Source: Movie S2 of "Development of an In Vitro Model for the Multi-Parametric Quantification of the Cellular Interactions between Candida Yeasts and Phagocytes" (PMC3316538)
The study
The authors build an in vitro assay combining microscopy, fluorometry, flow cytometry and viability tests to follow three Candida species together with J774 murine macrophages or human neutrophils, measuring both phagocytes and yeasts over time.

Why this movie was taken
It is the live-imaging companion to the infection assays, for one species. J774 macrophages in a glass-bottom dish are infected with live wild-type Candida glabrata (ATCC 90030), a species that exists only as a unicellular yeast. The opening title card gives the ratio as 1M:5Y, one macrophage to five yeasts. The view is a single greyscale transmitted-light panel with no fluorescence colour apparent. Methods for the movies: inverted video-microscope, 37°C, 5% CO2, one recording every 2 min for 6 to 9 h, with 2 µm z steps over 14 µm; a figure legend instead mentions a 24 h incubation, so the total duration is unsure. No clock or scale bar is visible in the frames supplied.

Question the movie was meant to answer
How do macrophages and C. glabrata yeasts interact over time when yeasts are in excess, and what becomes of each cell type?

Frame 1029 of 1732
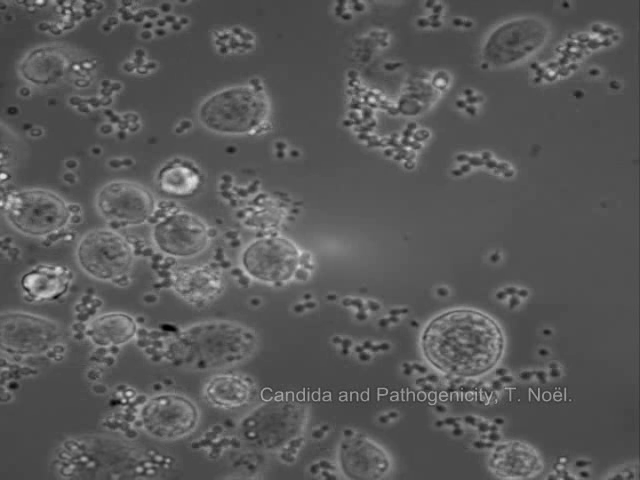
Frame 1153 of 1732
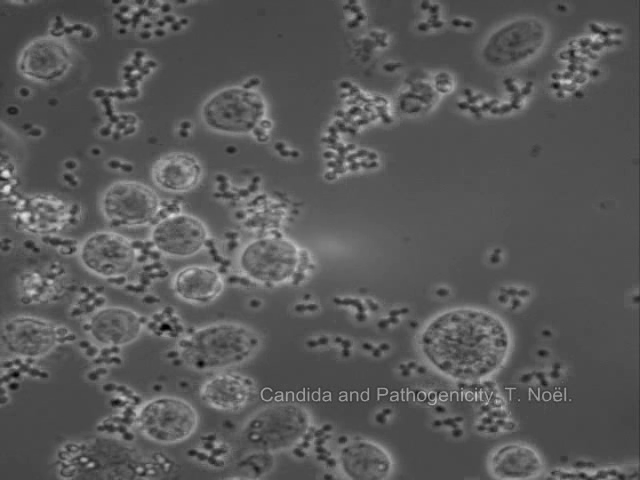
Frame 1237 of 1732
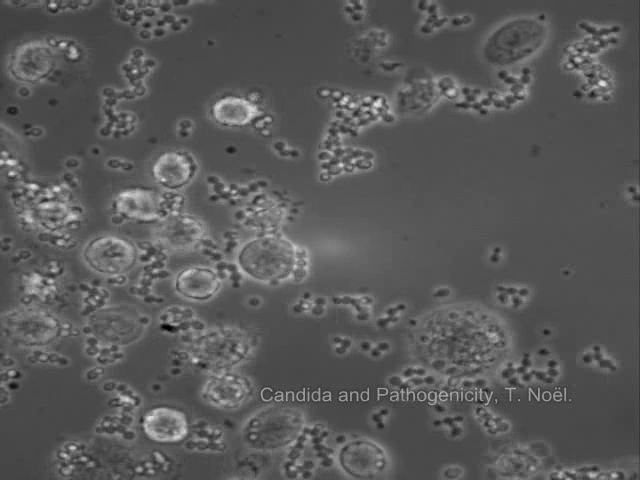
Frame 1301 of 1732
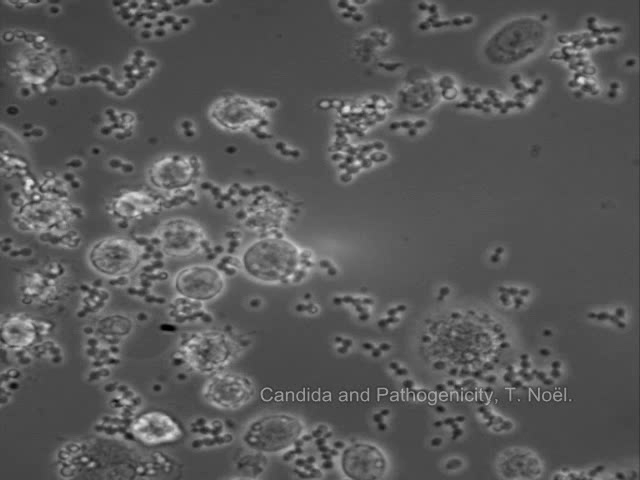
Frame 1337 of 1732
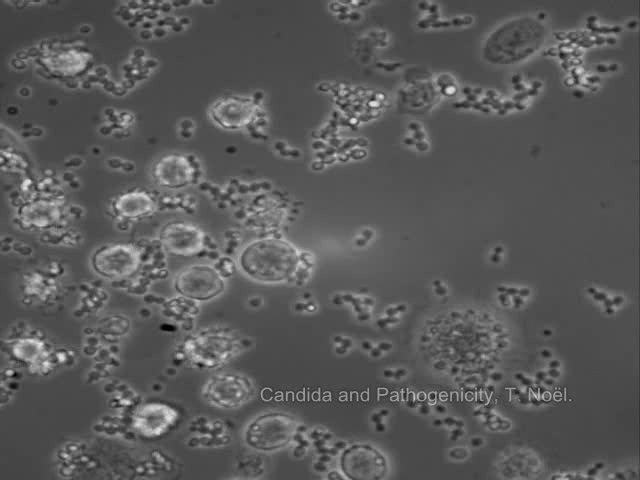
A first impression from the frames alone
Violent blebbing subsides into a long smooth stage, but each cell later balloons or lyses. Seen: the lowest cluster cell is coarse at 939-1087, smooth from 1136 to 1432, and ballooning or rimless at 1482-1531. The cell below is coarse at 889-988, smooth at 1029-1235, a pale ghost at 1237 and only a nucleus-like oval at 1284. The cell above is coarse at 1136, smooth at 1153 and ballooned at 1729. At a nominal 2 min per recording, the smooth stage in the first two lasts very roughly an hour or more. Inference: the smooth stage may be a delayed-lysis state, with blebs ending as energy or cortical tension falls, rather than recovery. Three cells are suggestive only.

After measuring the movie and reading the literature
Some dying macrophages bleb, go smooth, then burst
In a dish crowded with Candida glabrata yeast, 3 of 8 macrophages that clearly blebbed then sat smooth and quiet for roughly 40-80 minutes before ballooning and losing their outline, which looks like apoptosis ending in delayed rupture, although no death marker was imaged.

When macrophages share a dish with excess Candida glabrata, some do not simply pop. The first reader described three cells that bleb, turn smooth and later lyse. Two of those three hold, and I found one more. Across the field, 3 of 8 clearly blebbing macrophages follow this order; 5 do not, and it is 3 of 12 if doubtful blebbing cells are counted.

The movie has 207 recordings, or 6.9 h at 2 min each. The lowest cluster cell blebs from frame 919, is smooth from about 1129 to 1471, then pushes out a pale balloon and loses its rim. The cell below blebs from 850, is smooth from about 1000 and balloons at 1240. A cell at the bottom edge does so at 904, 1050 and 1225. Blebbing lasts about 35-50 min and the smooth stage about 40-80 min. Relative to an unchanged neighbour, movement falls from 2.0, 2.3 and 1.3 while blebbing to 0.85, 0.79 and 0.63 while smooth. Focus jumps fall elsewhere.

The reader's third cell does not fit: its smooth frame is part of a long oscillation, and it balloons directly from late blebbing. Others become a husk, a sphere with debris, a lobed body or stay coarse. One neighbour, J, may have been briefly disturbed and regained its outline. Texture and automatic radius did not support the staging, and in the first cell the quiet level is no lower than before blebbing in raw data.

The three smooth cells do not crawl or divide again, and all three balloon. That favours delayed lysis over recovery, and apoptosis-like death ending in secondary necrosis is the likeliest reading. Macrophages known to bleb first and balloon last when DFNA5 is present are the nearest precedent (PMC5216131). No membrane dye, caspase, ATP or actin signal exists here, so the type of death and the reason blebbing stops are inferred; the energy or tension idea is untested.

The source paper says that yeasts multiply inside until the phagocyte bursts and reports no stages. These three cells show few yeast-like bodies beforehand, which argues against simple bursting for them only; a loaded cell loses its rim at about the same time as two of them. The matching plot gives 96% survival at 5 h, so this field is not typical. The two other movies showed no clear case in spaced frames, and there is no uninfected control.

What is new is small: a known death sequence, with its timing, in three cells of one field.

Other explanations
1. Pyroptosis, necroptosis or other primary lytic death: about 18%. For: the last balloon looks the same, and C balloons straight from blebbing. Against in A, B, Q: 75-130 min from first bleb to balloon, with a smooth intact outline between.
2. True recovery from sub-lethal blebbing, then a second lethal event: about 13%. For: smooth outline; A's movement returns to its own earlier level (raw p=0.4); J's possible transient. Against: no motility returns and 3 of 3 balloon.
3. Mechanical bursting by yeasts growing inside (the source paper's statement for this movie): about 5% for A, B and Q, which show at most a few yeast-like bodies before blebbing. It may apply to others: the granular, apparently loaded cell R loses its rim about 1183-1240, at about the time B and Q lyse and before A. So I do NOT find that loaded cells outlast lightly loaded ones. Yeast load was judged by eye in one displayed plane.
4. Focus artefact or mitotic rounding: about 4%. Focus jumps fall elsewhere and K is unchanged; no daughters form.
UPSTREAM CAUSE, a separate untested question: nutrient loss, secreted factors, or light. S3 survival over similar imaging weakens light damage but the exposure settings are not known to match. The paper's glucose test was at 1M:1Y, not 1M:5Y.

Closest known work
NEAREST, opened: PMC5216131 (passages read). Same: macrophages start with blebbing and finish with ballooning and lysis in time-lapse. Differs: etoposide or virus trigger and molecular tests. Left as new: only the C. glabrata and J774 setting and the timing of a quiet smooth interval in 3 cells; the passages I read do not describe such an interval, but I did not watch its videos.
PMC12697764 (passages read): shrinkage and blebbing time-lapse in HeLa cells; secondary necrosis without a need for GSDME.
PMC8720079 (passages read): a phosphatidylserine-exposing, dye-excluding phase before rupture in L929 cells, by flow cytometry.
PMC4979437 (passages read): apoptotic blebs fuse to rebuild a cell body in cancer cells; says lack of ATP ends apoptosis in secondary necrosis.
PMC4238376 (passages read): J774.1 with C. glabrata filmed 6 h; rupture rare and similar with UV-killed yeasts; no bleb stages in the passages read.
PMC7433900 (passages read): glucose depletion by C. albicans kills macrophages; possible upstream cause.
PMC12977481 (abstract only): C. glabrata host cells burst after 2-3 days. PMC6797504 (abstract; word search in text found no match): GSDME-linked secondary necrosis in mouse macrophages.

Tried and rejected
Texture as a smoothness score: fails for A. Automatic radius for swelling: too noisy. First metric script failed with an error. An earlier draft said loaded cell R outlasts A, B and Q: a dense strip shows its rim fading at 1183-1240, so that was withdrawn. Blebbing versus survival and yeast load versus time to death: not testable here, because most scorable cells die, cells overlap yeast clumps, and there is one displayed plane. S1 and S3 were inspected in spaced frames only.

